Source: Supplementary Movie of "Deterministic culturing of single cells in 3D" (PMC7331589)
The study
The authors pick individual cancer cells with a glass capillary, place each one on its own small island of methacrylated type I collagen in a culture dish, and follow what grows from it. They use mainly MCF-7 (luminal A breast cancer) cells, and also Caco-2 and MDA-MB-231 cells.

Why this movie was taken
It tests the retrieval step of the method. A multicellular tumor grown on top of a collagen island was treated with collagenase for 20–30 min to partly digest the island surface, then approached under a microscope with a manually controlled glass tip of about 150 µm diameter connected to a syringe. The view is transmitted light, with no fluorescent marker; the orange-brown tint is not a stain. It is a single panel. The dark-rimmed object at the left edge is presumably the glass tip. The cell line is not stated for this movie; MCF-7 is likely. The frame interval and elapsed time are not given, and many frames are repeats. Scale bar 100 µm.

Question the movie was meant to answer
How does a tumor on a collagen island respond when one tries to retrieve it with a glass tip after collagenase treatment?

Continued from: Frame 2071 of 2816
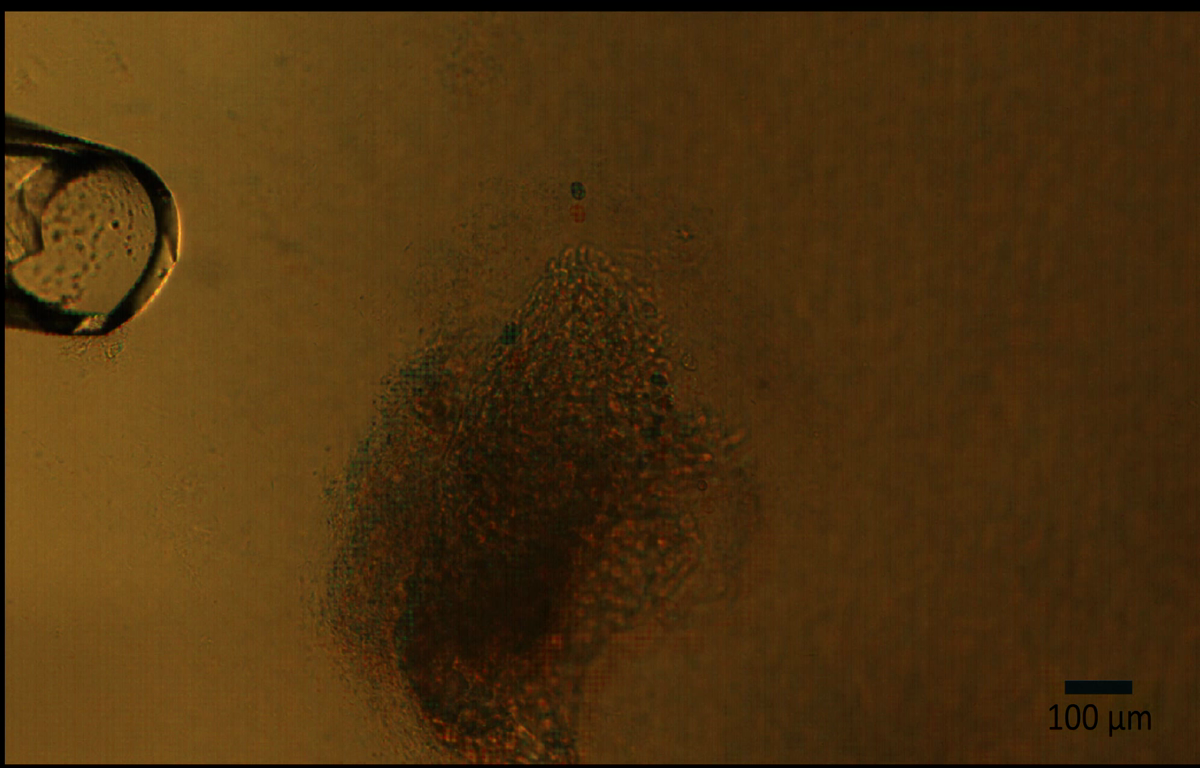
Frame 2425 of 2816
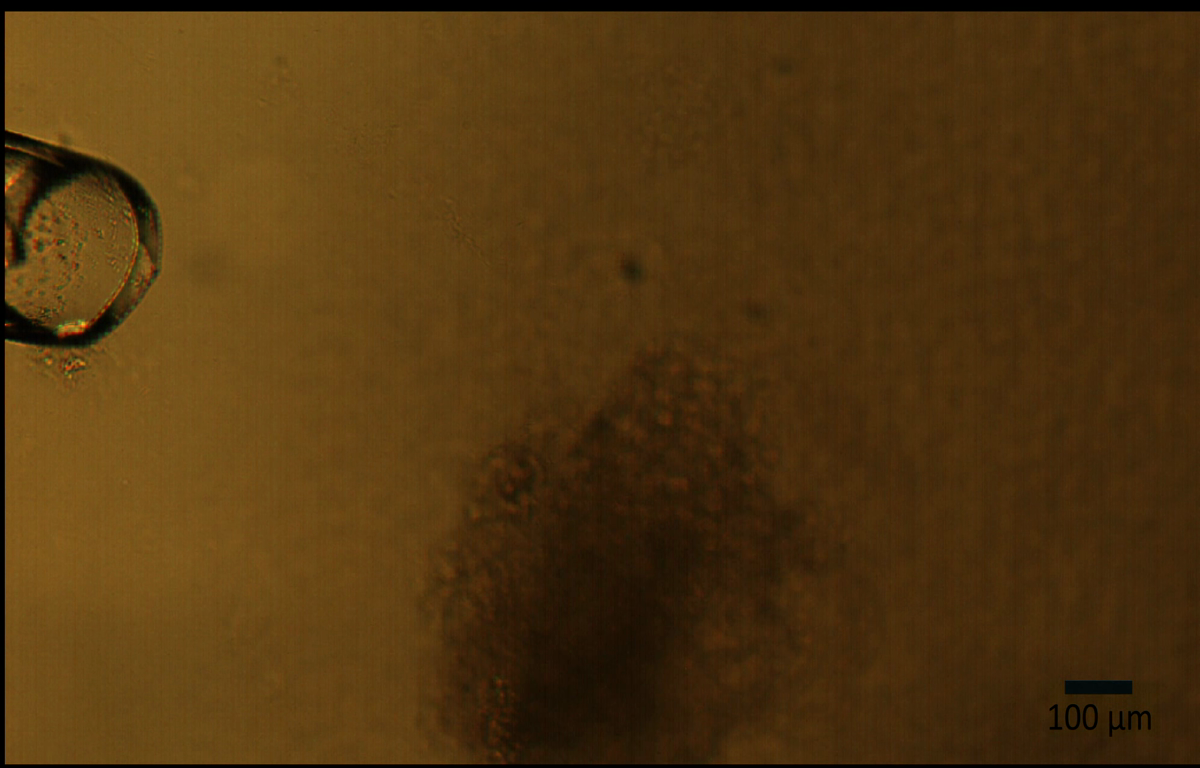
The tumor remains unanchored but coherent, shifting to and fro rather than settling into a grip on the surface. It moves away from the tip early, partly reverses, then moves off again, ending with its apex a little under 200 µm from where it began while the glass moves only about 30 µm. One small step of about 17 µm belongs to the dish. In several later steps the background texture stays fixed to within a few micrometres while the tissue moves 25–55 µm, so it slides over the surface by itself. Weak reversing flow would explain this better than cell migration, which would need traction and would not keep changing direction.

Across these shifts the visible mass stays about 650 µm wide, so junctions, perhaps with leftover matrix, still hold it and no compaction is evident. As focus changes, a crease comes and goes between the dense band and the flap nearer the tip, supporting a sheet folded into layers at different heights. With focus nearer the surface, sharp translucent arcs and a granular, cell-free veil stand out beyond the frayed side and move with it, as attached collagen film would. The final loss of cell outlines is defocus, not lysis.

The small clump's gap from the apex widens from roughly 80 to 120 µm, then stays there while both travel together, which suits a loose hold in the veil or simply a shared current. Viability remains untested.

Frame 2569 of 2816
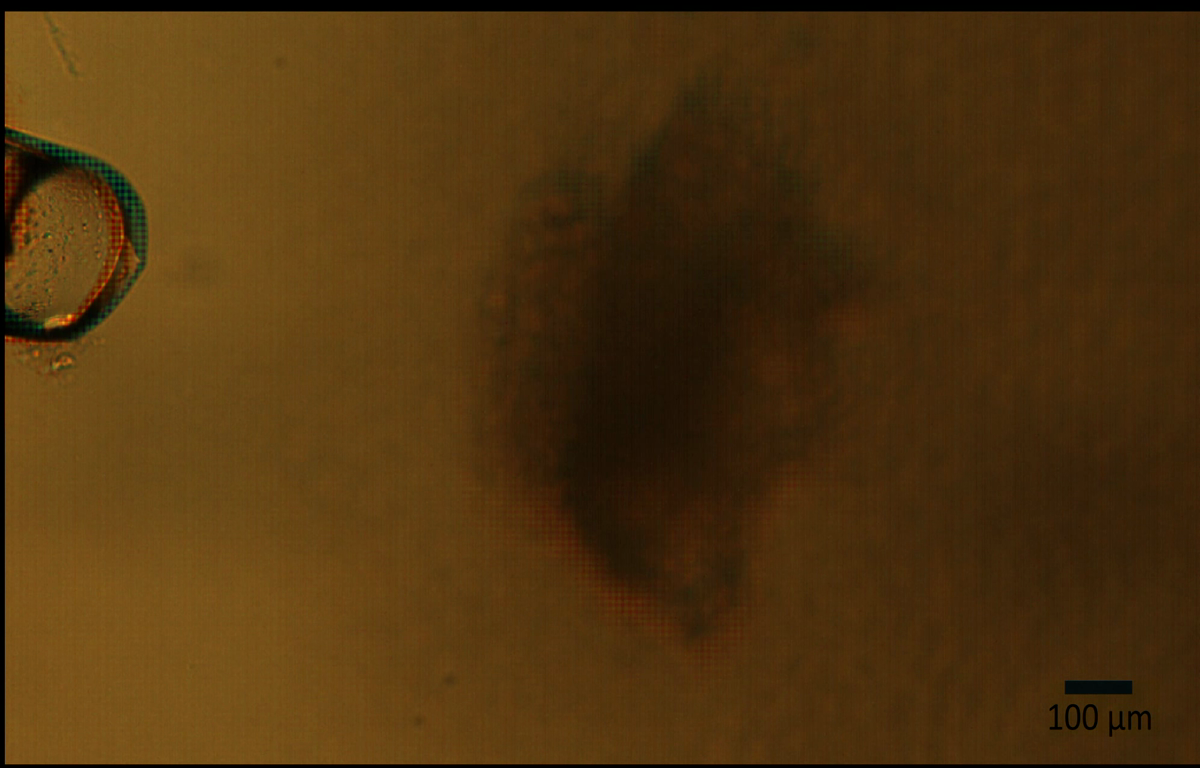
The tumor rides as one intact body, and its whole outline now comes into view for the first time since shortly after release. It moves in two abrupt steps, roughly 100 and then 300 µm, while the tip stays nearly still. The small clump keeps its gap of about 120 µm through the first step, and the tissue does not visibly rotate. Movement of the dish, perhaps to centre the tumor, explains this better than independent drift, so the shift says little about anchorage.

The mass measures about 840 by 560 µm, close to its size on release, so junctions, probably helped by residual matrix, still hold it without visible compaction. Its far end tapers to a point with a dark, sharply bounded edge, which suggests folding there too. The slightly greater width could be partial unfolding, viewing angle or blur. Cell outlines fade at the end through defocus, not dissociation. No spreading or protrusions are visible; viability and reattachment remain untested.

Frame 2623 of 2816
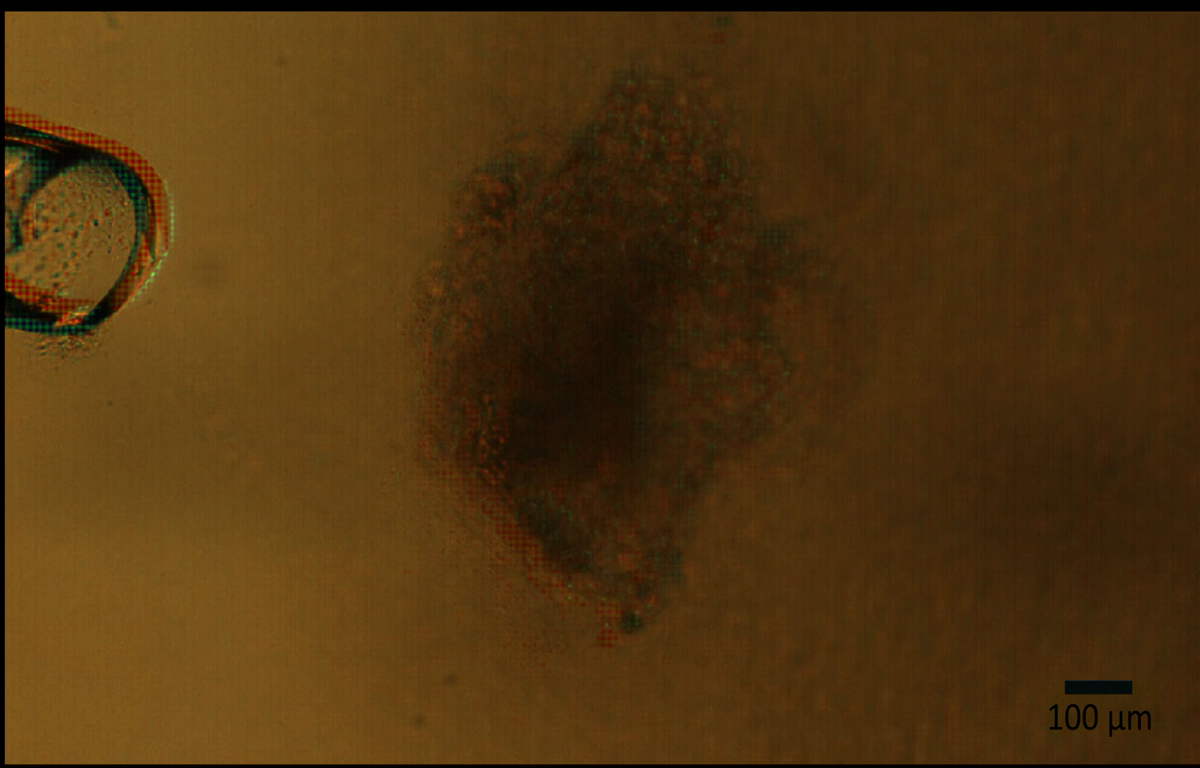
The tumor remains a coherent mass, and its cells come back into view without any sign of having dispersed. It first shifts by about 50 µm while out of focus, then is displaced abruptly by roughly 140 µm, ending about 100 µm nearer the tip. Its two pointed ends move together, so it barely rotates. Over the same period the mouth darkens and clears again, probably as the glass leaves and re-enters the liquid. For the larger shifts, medium pushed by the dipping tip and movement of the dish cannot be told apart. Between them, however, the tissue appears to creep by about 15 µm while the background stays still, which suggests that it is still free to slide.

Many small, rounded cells are now distinguishable from the thinner flaps to the pointed far end, packed around the dense, probably folded core. This supports defocus, not dissociation, as the cause of the earlier loss of outlines. The mass is still about 850 µm long; its apparent broadening may only mean that thin flaps have become visible. No spreading, protrusions or obvious compaction is seen, and viability remains untested.

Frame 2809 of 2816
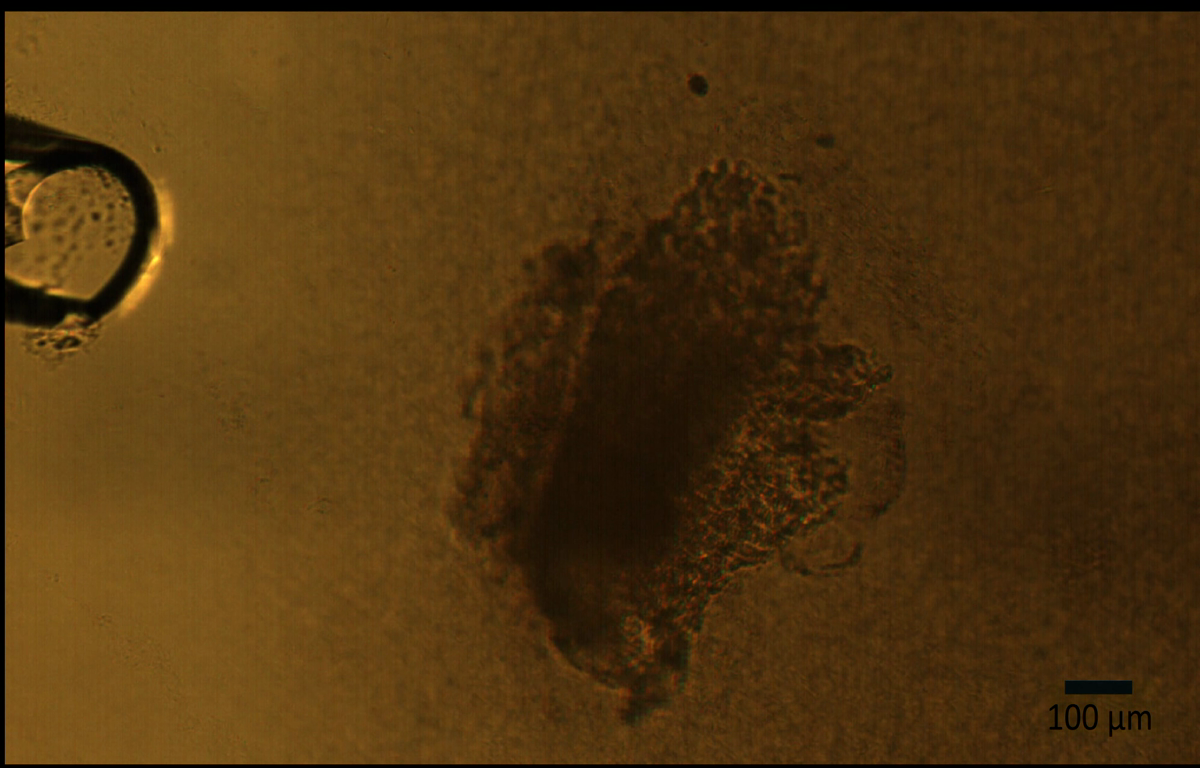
The tumor ends the retrieval as one folded, cohesive tissue, still about 850 µm long. Refocusing resolves its rounded cells, a dense central band bordered by a straight crease, and thinner flaps on both sides. The band looks longer and sharper than before, which could mean further folding, but the change of focus alone may explain it.

A shift of about 80 µm comes with the dish, since the background texture moves equally. Afterwards the background and tip stay still while the tissue creeps by about 35–70 µm and turns by about 3°. Two loose specks turn with it, so a weak swirl in the medium is likelier than cell motility, and nothing anchors the tumor yet. One speck may be the earlier clump, still about 120 µm from the apex.

Thin translucent arcs and a granular veil still extend beyond the frayed flap and are probably residual collagen film, suggesting that some softened matrix came away with the cells. A small cluster remains on the outer glass, so minor loss is possible. Junctions, perhaps helped by this matrix, therefore survived detachment and squeezing, but no protrusions or spreading appear, and viability and reattachment remain untested.

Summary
The tumor is a cohesive cancer-cell colony about 930 µm across, held by cell–cell junctions and by attachments to collagen (frame 1). Collagenase weakens the collagen; in oral epithelial aggregates it is reported to leave the extracellular parts of membrane proteins intact [PMC5099970]. The colony stayed whole while the tip came alongside, but tumor and softened gel were pushed together, most near the glass (frames 201–277), and the near margin was dented by about 40 µm (frame 321). It then detached between two recorded images (frames 511–516) and was drawn into the glass, almost certainly by suction. It folded and bunched through the mouth, slowing and then speeding up at the end, and was nearly all inside by frame 1111.

The tip was probably lifted out and re-immersed between frames 1111 and 1597, with the tumor largely out of sight. Tissue re-emerged by frame 1807 and was free as one main mass by frame 1873, with a thin cell-free film at its frayed side (frame 1856). It then shifted without anchoring or dispersing. Some shifts were the dish (frames 2421–2511, 2656–2696), but others occurred against a still background (frames 1961–2016, 2166–2366, 2696–2806). It ended about 850 µm long and still folded (frame 2809). Junctions, perhaps helped by residual matrix, therefore outlasted attachment to the island. The frames give no elapsed times.

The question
The movie answers the question partly. After collagenase, the tumor yields elastically to a push, then lets go of its island under suction and can be aspirated, held and expelled as one connected, deformed tissue. Frames 277–631 show denting and detachment without a visible tear, frames 631–1111 show uptake with no obvious cell patch left behind, and frames 1807–1873 show release. Frames 1945–2809 show that cohesion persists despite folding, frayed edges and possible minor cell loss.

Without an undigested control, the movie cannot show that collagenase was necessary, or separate its effect from suction. It does not show viability, regrowth or complete cell recovery. One tumor also says nothing about how reliably retrieval works.

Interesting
1. The tumor does not reopen into its original disc, and its dense band and crease persist to frame 2809. Apposed layers may stick together, or junctions may have rearranged irreversibly in the glass. Folding is likely; its cause is a guess. Confocal stacks over hours, with or without E-cadherin blockade or myosin inhibition, would test this.

2. A granular, cell-free film with sharp curved edges extends up to about 190 µm beyond the frayed flap on release and travels with the tumor (frames 1856–2809). It may be collagen. If so, detachment partly reflects matrix failure rather than integrin release, and residual matrix may help cohesion; the gel's movement with the tumor before detachment (frames 201–321) fits an adherent, softened layer. That the film exists is clear; its identity is moderately likely. Second-harmonic imaging, or labelled collagen with integrin staining, could tell.

3. Before retrieval, cells are polygonal along one margin and more elongated along the opposite one (frame 1), whereas resolvable cells look rounded afterwards. This could mean regional differences in adhesion or migration, lost on detachment. The asymmetry is fairly clear; its meaning is uncertain, since focus or enzyme could contribute. Imaging before and after collagenase, with E-cadherin, paxillin and actin staining, would test it.

